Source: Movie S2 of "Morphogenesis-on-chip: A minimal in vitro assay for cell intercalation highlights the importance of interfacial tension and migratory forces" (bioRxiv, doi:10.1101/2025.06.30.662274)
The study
The authors confine small groups of cells on adhesive micropatterns, aiming for four-cell groups (quadruplets) in which neighbour exchange can be filmed and forces measured away from a whole tissue. Pattern design followed earlier work on how cell-cell junctions position themselves relative to areas without extracellular matrix protein.

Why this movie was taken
It is part of a test of several pattern shapes, here the "corner and circle" design. The cells are presumably MDCK (dog kidney epithelial) cells; the movie caption does not say. The opening image shows the pattern itself, bright on grey: four L-shaped corners around a central patch (the patch looks squarish). Patterns are made of fibronectin with fluorescent fibrinogen. The cell images look like phase contrast, with no visible fluorescent marker. Layout: one large panel at top left and 20 small ones, each a separate pattern. Clock in hours:minutes, reading 24:00 h at the end; the frame interval is not stated. Scale bars 20 µm.

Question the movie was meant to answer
How do cells settle, spread and arrange themselves on this pattern over time, and what groupings, if any, do they form?

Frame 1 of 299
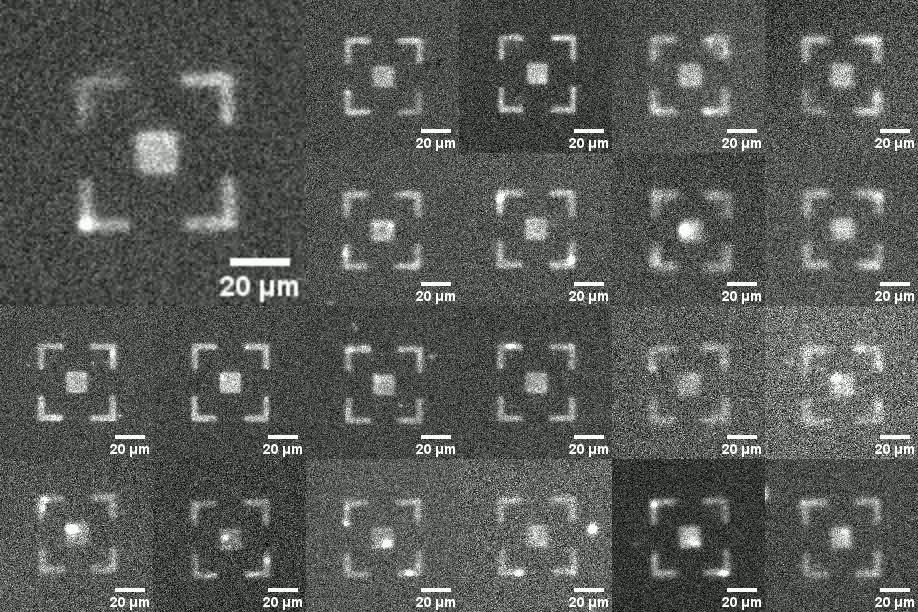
The cells in this assay will live on small adhesive islands, where integrins can grip only the printed fibronectin. On such islands epithelial cells normally attach, flatten by actin-driven protrusion, form focal adhesions on matrix and stretch contractile actin cables across the gaps between. Neighbours bind through E-cadherin, and actomyosin tension at those contacts sets their length and decides whether cells hold or swap partners. In earlier work, junctions tended to come to rest over matrix-free areas, with cell-matrix adhesions kept away from them.

The design appears to exploit that rule: each of four cells could anchor on one corner, with junctions lying along the gaps between corners. The central patch offers a shared foothold where the four would meet, and might favour one pair keeping contact there. The experiment asks whether cells, presumably MDCK, actually adopt this arrangement.

For now the frame shows only the matrix, through its labelled fibrinogen: four L-shaped corners, roughly 50 µm across, around a patch about 15 µm wide, repeated in all 21 panels. Coating density varies, and the brightest spots are probably protein aggregates that could locally alter adhesion. No cells can be made out, but this fluorescence image would not reveal unlabelled cells, so their starting state remains unknown.

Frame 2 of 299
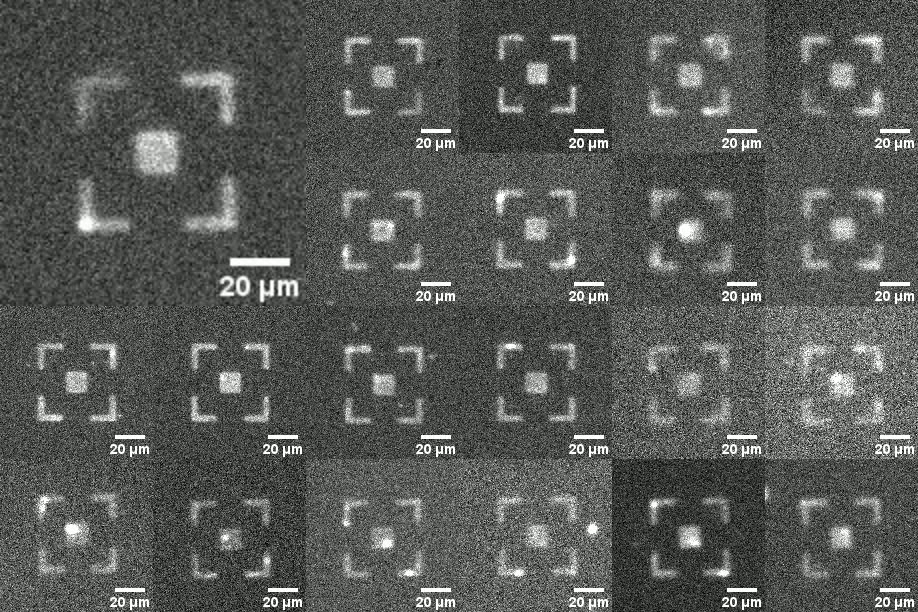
The fibronectin islands are unchanged: every corner and central patch keeps its shape, its place and its uneven coating, down to the same bright aggregates. This is probably the same picture of the matrix held on screen, so it says nothing about whether the printed protein is stable over time, and the cells, which this fluorescence view would not reveal, remain unassessed. No attachment, spreading or contact between cells can be read yet.

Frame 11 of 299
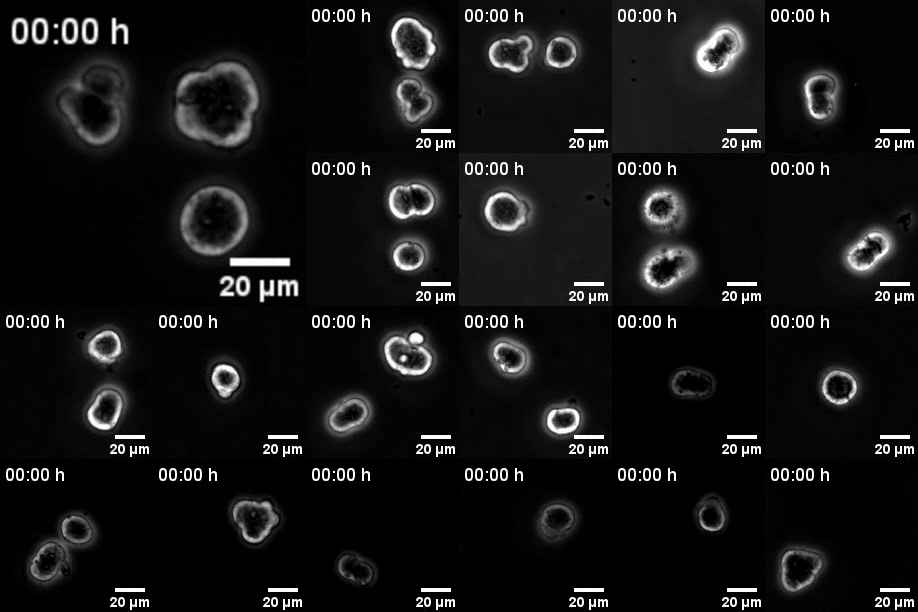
The cells are attached but unspread. They are compact and rounded with bright phase halos, which marks tall, thick cells whose cortical tension outweighs adhesion. No broad flat protrusions show, so integrin grip is probably weak and focal adhesions few. Time 00:00 starts the recording; time since seeding is unknown. On the study's connected designs, a closed square and a cross, cells are already flat at their own 00:00, so separated adhesive areas may explain the rounding better than lack of time, though start times could differ.

Comparing positions with the matrix pictures, most bodies sit on or beside fibronectin, usually a corner, sometimes the central patch. The large panel has bodies near three of its four corners. This suggests that cells were caught where they touched matrix, while passivated areas held few.

Occupancy is uneven: some islands carry one body, others two or three. Many bodies are two-lobed or lumpy, so they may be doublets or small clumps left from incomplete dissociation, though late division or blebbing could look similar. Reliable cell counts, and therefore quadruplets, cannot yet be read. Separate bodies mostly lie too far apart to touch, but on one island a body on the central patch already meets a neighbour on a corner.

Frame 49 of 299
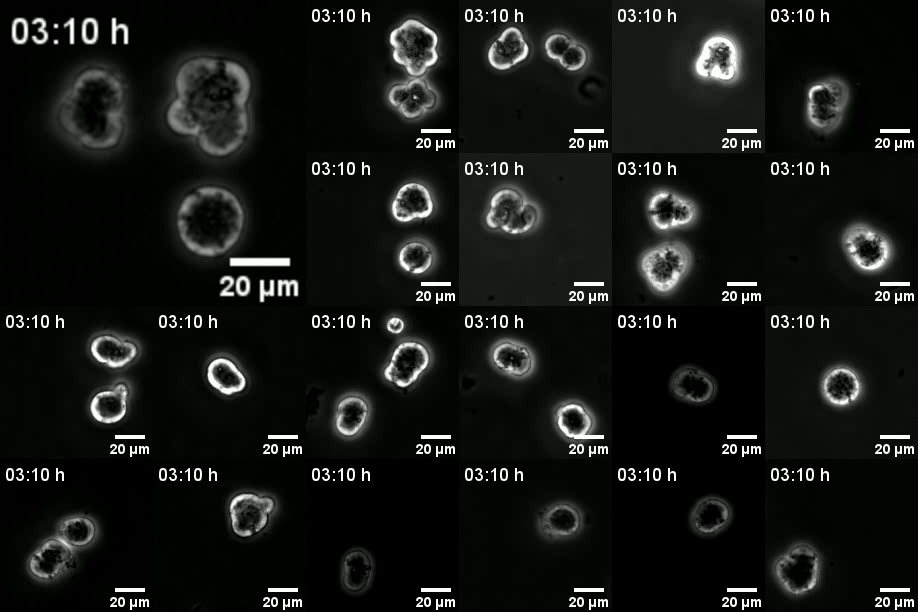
The cells stay alive and motile but still fail to spread: three hours on, bodies remain tall and haloed, without broad flat lamellae. Cortical contractility probably still outweighs integrin adhesion, perhaps because matrix contact is small. Cells in clumps seem to hold each other better than they hold fibronectin. Lobes bulge, turn and regroup every half hour or so without separating, and in the large panel the biggest clump changes from compact to deeply lobed. This supports small multicellular clumps, with cadherin contacts probably keeping them together, although blebbing could contribute.

In one island, a two-lobed body rounds up, stretches into a dumbbell toward its neighbour by about two hours, then shortens again, so that approach gave no lasting join. Elsewhere a round body elongates and becomes two-lobed by 03:10, suggesting division, though a turning doublet could look the same. One small bright sphere has come away from its clump, probably a dying cell or fragment. No quadruplet laid out over the four corners has formed.

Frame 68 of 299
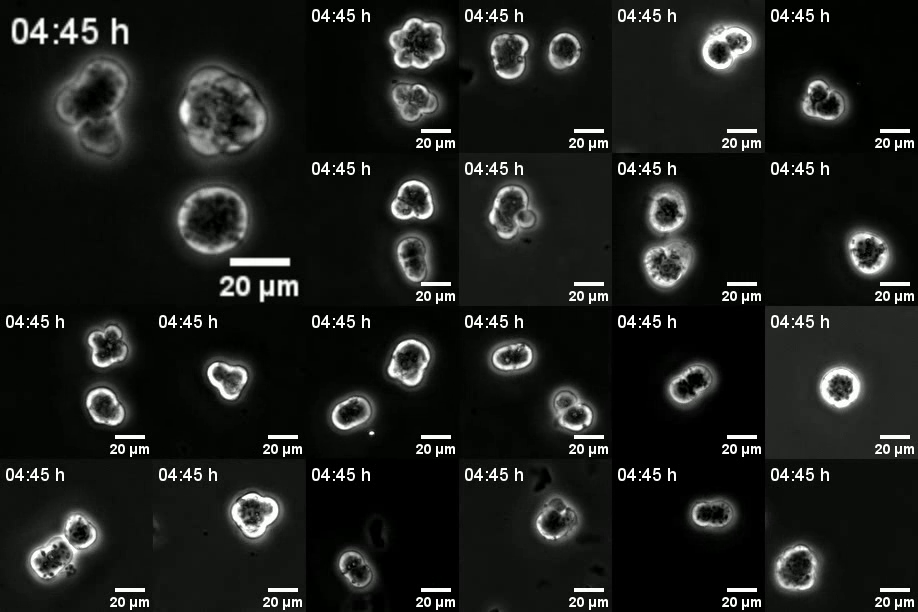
The clumps are remodelling their own cell contacts rather than spreading on fibronectin. In the large panel, the biggest clump goes from deep clefts to four even lobes by 03:40, then draws into a nearly smooth disc by 04:45. This resembles compaction, in which cadherin adhesion lengthens cell contacts while cortical tension smooths the outer surface. It is reversible elsewhere: one lobed clump becomes a smooth oval by 04:00, then bulges again. Lobe patterns change within 15 minutes while bodies roughly hold position, suggesting a weak foothold on matrix with mobile cells above.

Several oval or round bodies gain a waist and become dumbbells over 30–90 minutes. Some may be divisions, but turning doublets would look the same. Epithelial cells usually flatten on fibronectin within a few hours, so staying tall at 04:45 strengthens the case for poor matrix engagement. Most separated clumps remain apart, and no quadruplet spans the corners.

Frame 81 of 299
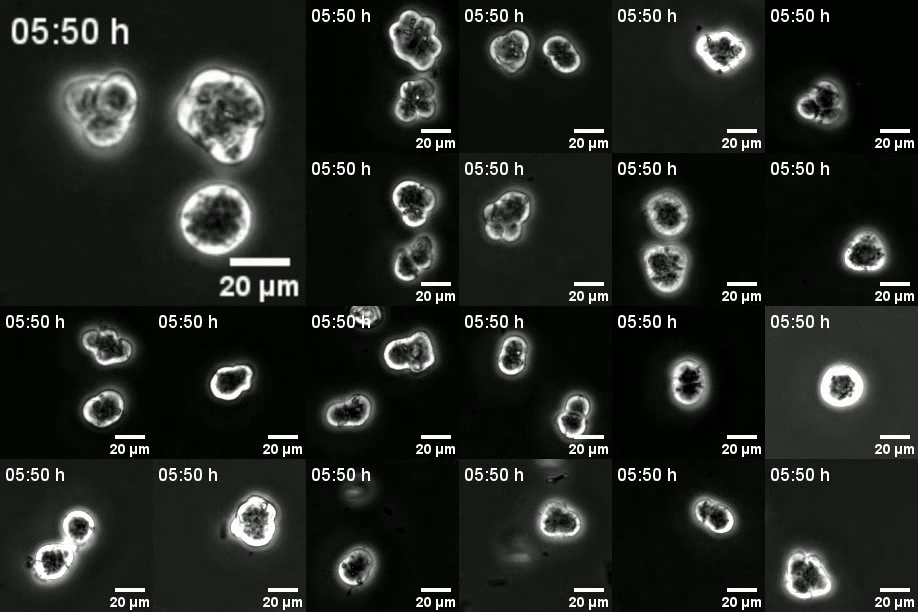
The clumps keep turning and deforming as cohesive units, still with little sign of spreading on fibronectin. Several two-lobed bodies change orientation without separating: one oval swings by about a quarter turn between 04:45 and 05:20, and a waisted pair goes from oblique to upright within the hour. This favours turning doublets over division for some of the earlier dumbbells, although reshaping could mimic rotation. MDCK doublets are known to rotate in other settings, driven by actomyosin; weak matrix anchorage would make it easy here.

The compaction in the large panel was partial and temporary. By 05:20 the biggest clump pushes out a lobe toward the round body below, and the lobe enlarges by 05:50, so cortical tension and cell contacts are probably still rebalancing. That round body stays smooth throughout.

Elsewhere, two clumps nearly meet at 05:20–05:30, then draw apart. Two others have become angular, possibly through local matrix anchoring, but they remain tall and haloed. No quadruplet spans the corners.

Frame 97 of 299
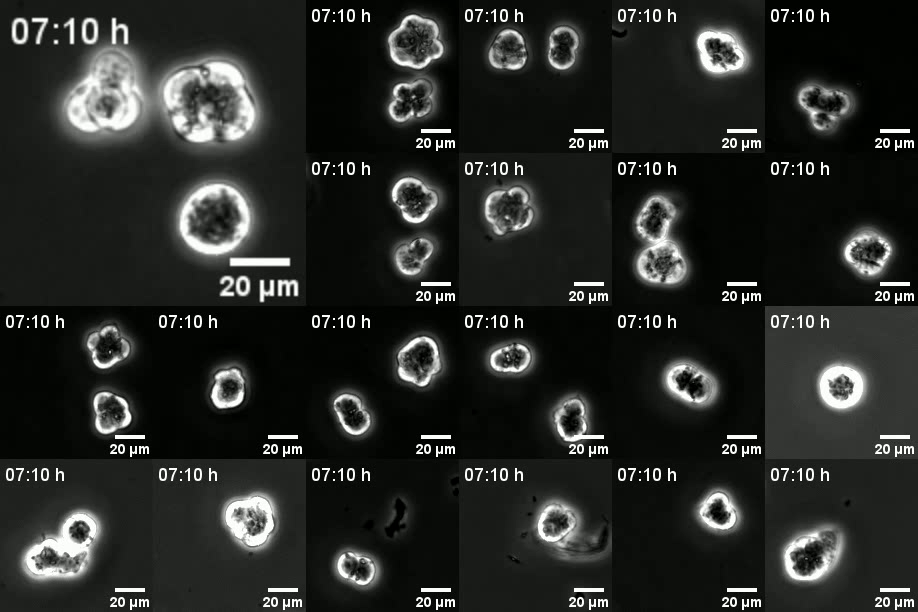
Most clumps still behave as cohesive, weakly anchored units, but one is reaching new matrix. A clump seated at a corner puts out a dimmer, less haloed extension by 06:45, with its tip over the central fibronectin patch, and keeps it to 07:10, by when the clump has lengthened from about 37 to 48 µm. This fits an actin-driven protrusion crossing the bare gap of roughly 16 µm and taking hold, although a displaced lobe lying low could look alike. Another clump loses its smooth outline from 06:55 and broadens along one side. A similar extension on a third clump is gone within 15 minutes.

Elsewhere, rolling and reshaping continue: one upright two-lobed body lies crosswise by about 06:30. In the large panel, the lobe facing the round body is drawn back in, leaving a squarish clump with broad lobes, so that approach produced no join. Its triangular neighbour raises a new lobe from 06:30, probably as cells climb over one another. In another island, a round body elongates between 06:55 and 07:10 and now meets the clump below it; adhesion is not yet shown.

Some clumps have about four lobes, possibly four cells, but they stay compact instead of spanning the corners.

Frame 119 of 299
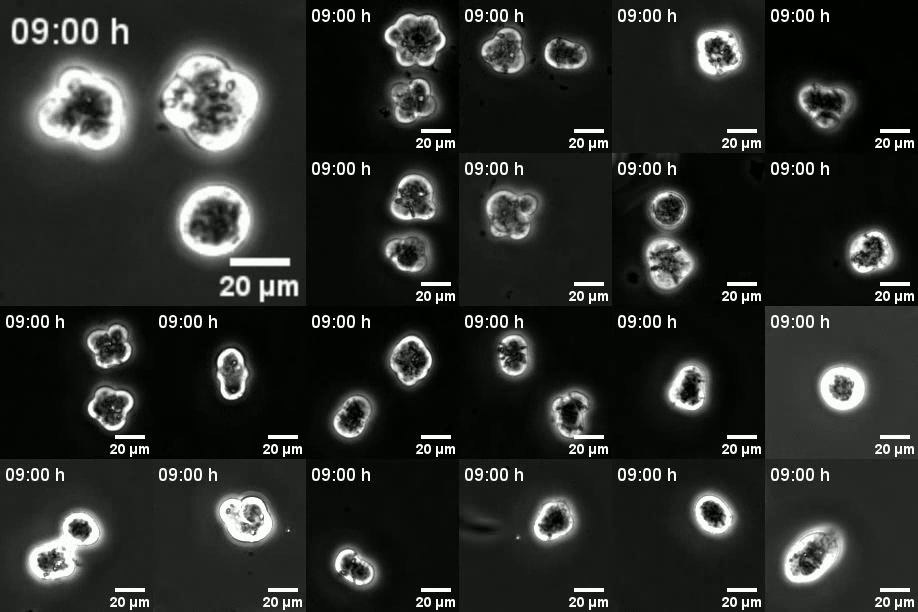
Most clumps keep rolling as bound units, but the reach from a corner to the central patch lasts. The dim extension fills out, and from about 07:40 the whole clump is a smooth oval some 46–48 µm long, still stretching from its corner to the patch at 09:00. Cells probably moved onto the new foothold behind the protrusion, so two separated adhesive areas now hold one clump. The clump that had broadened along one side gathers in again, so that was probably a repositioned or out-of-focus lobe.

In the large panel, the raised lobe of the triangular clump shifts sideways and settles among its neighbours by 09:00, while the biggest clump goes from square to diamond, as if turned about 45°. Elsewhere, a two-lobed body makes a quarter turn by about 08:25, and a small clump switches between elongated, four-lobed and round outlines within 15–20 minutes. Cortical actomyosin probably drives this, with little integrin anchorage to resist it.

Contacts between clumps vary. The elongated body that had met its neighbour separates by about 08:25 and becomes a smooth sphere, perhaps mitotic rounding or a doublet seen end-on. Another pair, touching in nearly every frame since 00:00, stays together while one partner turns, suggesting real adhesion. No quadruplet spans the corners.

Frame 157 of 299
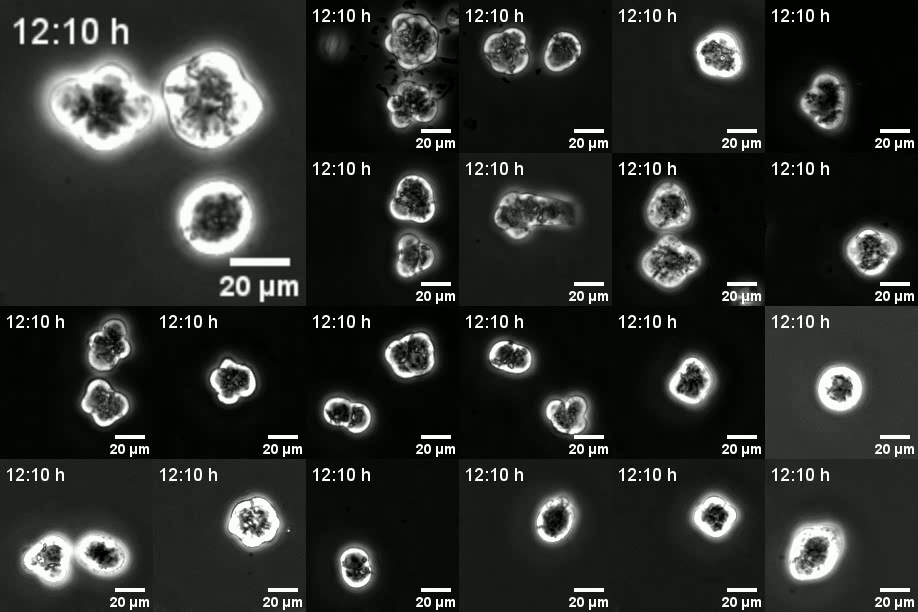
Two clumps now reach new matrix by protruding across bare gaps. In the first, a small dark body lies ahead of the clump at 10:10 and a thin neck joins them at 10:20. The clump's edge then advances, covering about 24 µm in 20 minutes, to the neighbouring corner and holds there through 12:10, dim and straight-sided, while the rear keeps its own corner. This looks like a filopodium finding fibronectin and then widening, as endothelial cells do across 8 µm gaps (PMC7511357); the gap here is about 19 µm.

In the second, the partner in a long-touching pair that had sat on the central patch since 00:00 throws a thin sheet over a corner at 11:40, moves its body after it and has left the patch by 12:10. Its neighbour stays on another corner, still in contact. Such a move, front grip followed by rear release, resembles crawling by integrin adhesion and actin protrusion. The rest stay tall and haloed.

In the large panel, the triangular clump stretches toward the biggest clump by 10:05, pulls back by 10:35, then reaches it again by 12:10; a cadherin-based join is unproven.

Some clumps may be gaining cells: a narrow two-lobed body becomes a four-lobed cluster by about 11:20, though turning could contribute. None spans the four corners.

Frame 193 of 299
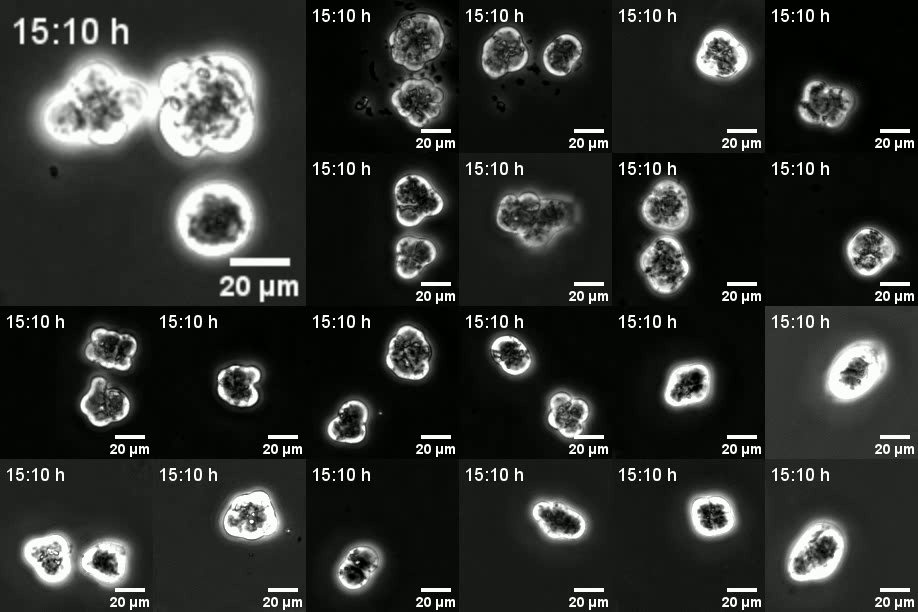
One clump extends its hold to a third adhesive area. It keeps its stretch between two corners, and from about 13:40 a thin, weakly haloed sheet with a concave free edge spreads over the central patch and is still there at 15:10. Concave edges between adhesive sites fit a contractile actin cable stretched over bare substrate, though actin is not labelled.

A smooth round body that had sat on the central patch since 00:00 also finds a second foothold. It elongates at 13:10, and by 13:30 its centre has shifted about 16 µm toward one corner; it then lies as an oval between patch and corner through 15:10. A shift this fast and this well aimed favours a protrusion gripping the corner over division. Most other clumps remain tall and haloed, so cortical tension and cell-cell adhesion probably still outcompete spreading.

Contacts between clumps are reversible. In the large panel the triangular clump pulls away from the biggest one around 13:10–14:10, then reaches it again by 14:40. The pair that had touched since 00:00 parts by 13:40, after one partner changed foothold, and is still apart at 15:10, so matrix grip probably pulled against their junction.

Several small clumps now show four lobes, one like a cloverleaf, perhaps compact quadruplets, but none spans the four corners.

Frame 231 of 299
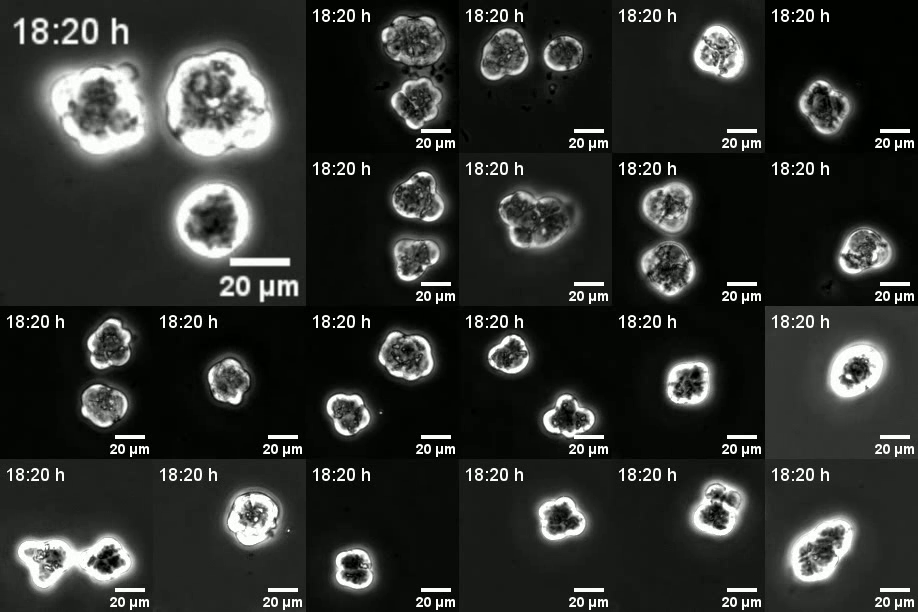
The clumps keep trading brief contacts and reshuffling their cells, while the few that bridge adhesive areas hold on. The clump on two corners and the central patch loses its thin concave margin and gathers into broad, rounded lobes by 18:20, yet still covers all three areas. It is probably taller again but not detached. The clump stretched from a corner to the patch has lengthened to about 56 µm, and the oval between patch and corner keeps its place, so these footholds are stable for hours.

In the large panel the biggest clump stretches far enough by 15:40 to touch the round body below, then draws back. The triangular clump, after meeting it again, is apart at 16:45, close at 17:15 and clearly separate and squarer by 18:20. Cadherin contacts between these clumps probably form too small or too briefly to outlast actomyosin-driven shape change. Another pair is joined by a narrow bridge at 18:20, though overlapping halos exaggerate such contact.

The earlier cloverleaf now shows three lobes, so lobe number is a poor cell count; a packed tetrahedral quadruplet could look either way as it turns. One compact body gains a small lobed cap after 17:50, probably by cells shifting outward, though a new arrival is possible. None spans all four corners.

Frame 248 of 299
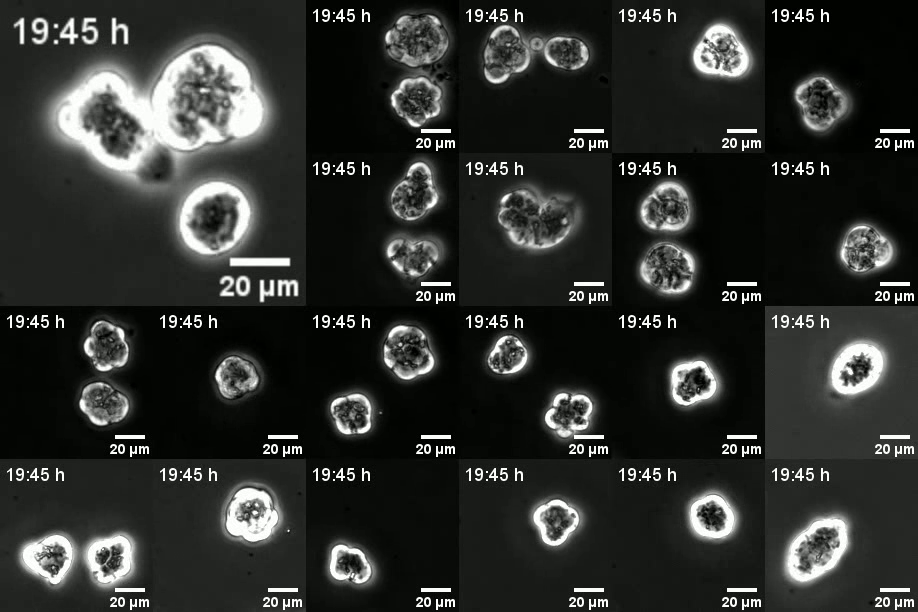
One clump in the large panel reaches for new matrix quickly. A faint dark wisp appears over the central patch at 19:15, ahead of the triangular clump on its corner. By 19:30–19:45 a dark, almost unhaloed body lies on the patch, joined to the clump, which elongates toward it. Low halo and a position on the fibronectin favour a thin, actin-driven margin gripping the patch, though a cell slipping to a lower plane could look the same. The triangular and biggest clumps meet again, so far for under half an hour.

Elsewhere the cells keep reshuffling. The narrow bridge between two clumps is gone by about 19:00, so that join did not last. The lobed cap is absorbed soon after 19:00, leaving a smooth round body, which favours cells shifting within the clump over a new arrival. The former cloverleaf goes from three lobes to about five; turning, division or blebbing could each contribute. The clump lying over two corners and the central patch becomes roughly triangular, then deeply cleft, without giving up any of the three areas, so its cells rearrange above a footprint that stays put. No quadruplet spans the corners.

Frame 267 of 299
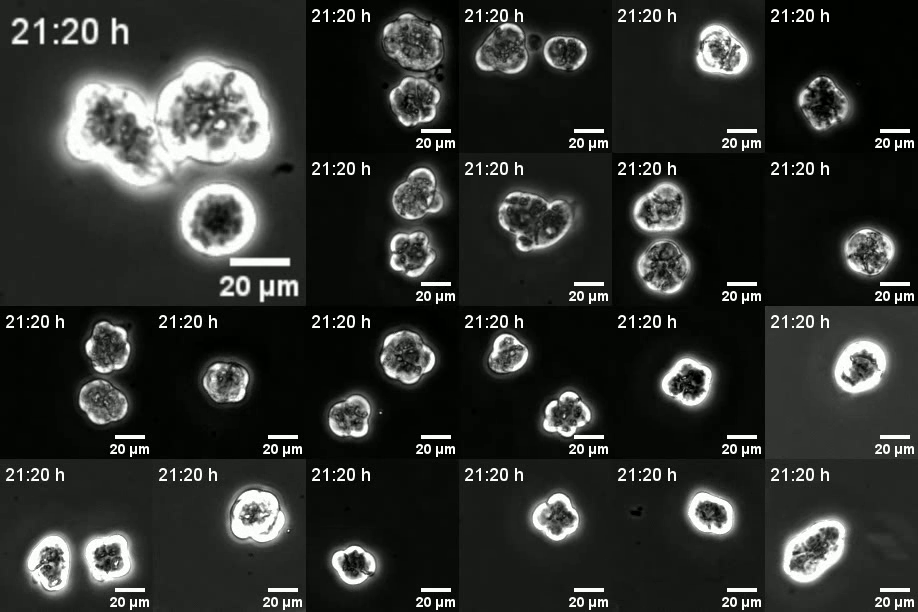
The triangular clump's reach has become a foothold. In the large panel the dark, low-halo body shrinks from 20:00 and is nearly gone by 20:30, but meanwhile the clump's own thick, haloed body moves onto the central patch and overlaps most of it by 21:20, with a faint, tapered margin ahead. Its cells probably followed the thin protrusion onto the fibronectin instead of drawing it back, so the clump now stretches from beside its corner to the patch without flattening. The move also presses it against the biggest clump, and the two stay in contact throughout, now for over an hour and a half. Cadherin adhesion may be strengthening, though the outlines have not fused. The biggest clump meanwhile reshapes into a broad, many-lobed dome, so its cells still move.

Elsewhere, one three-lobed clump shows four lobes by about 20:50, while another absorbs its side lobe and rounds up. The clump covering two corners and the central patch partly fills its cleft and bulges at another edge, still over all three. Such changes without separation fit cells rearranging inside cohesive clumps. No quadruplet spans the corners.

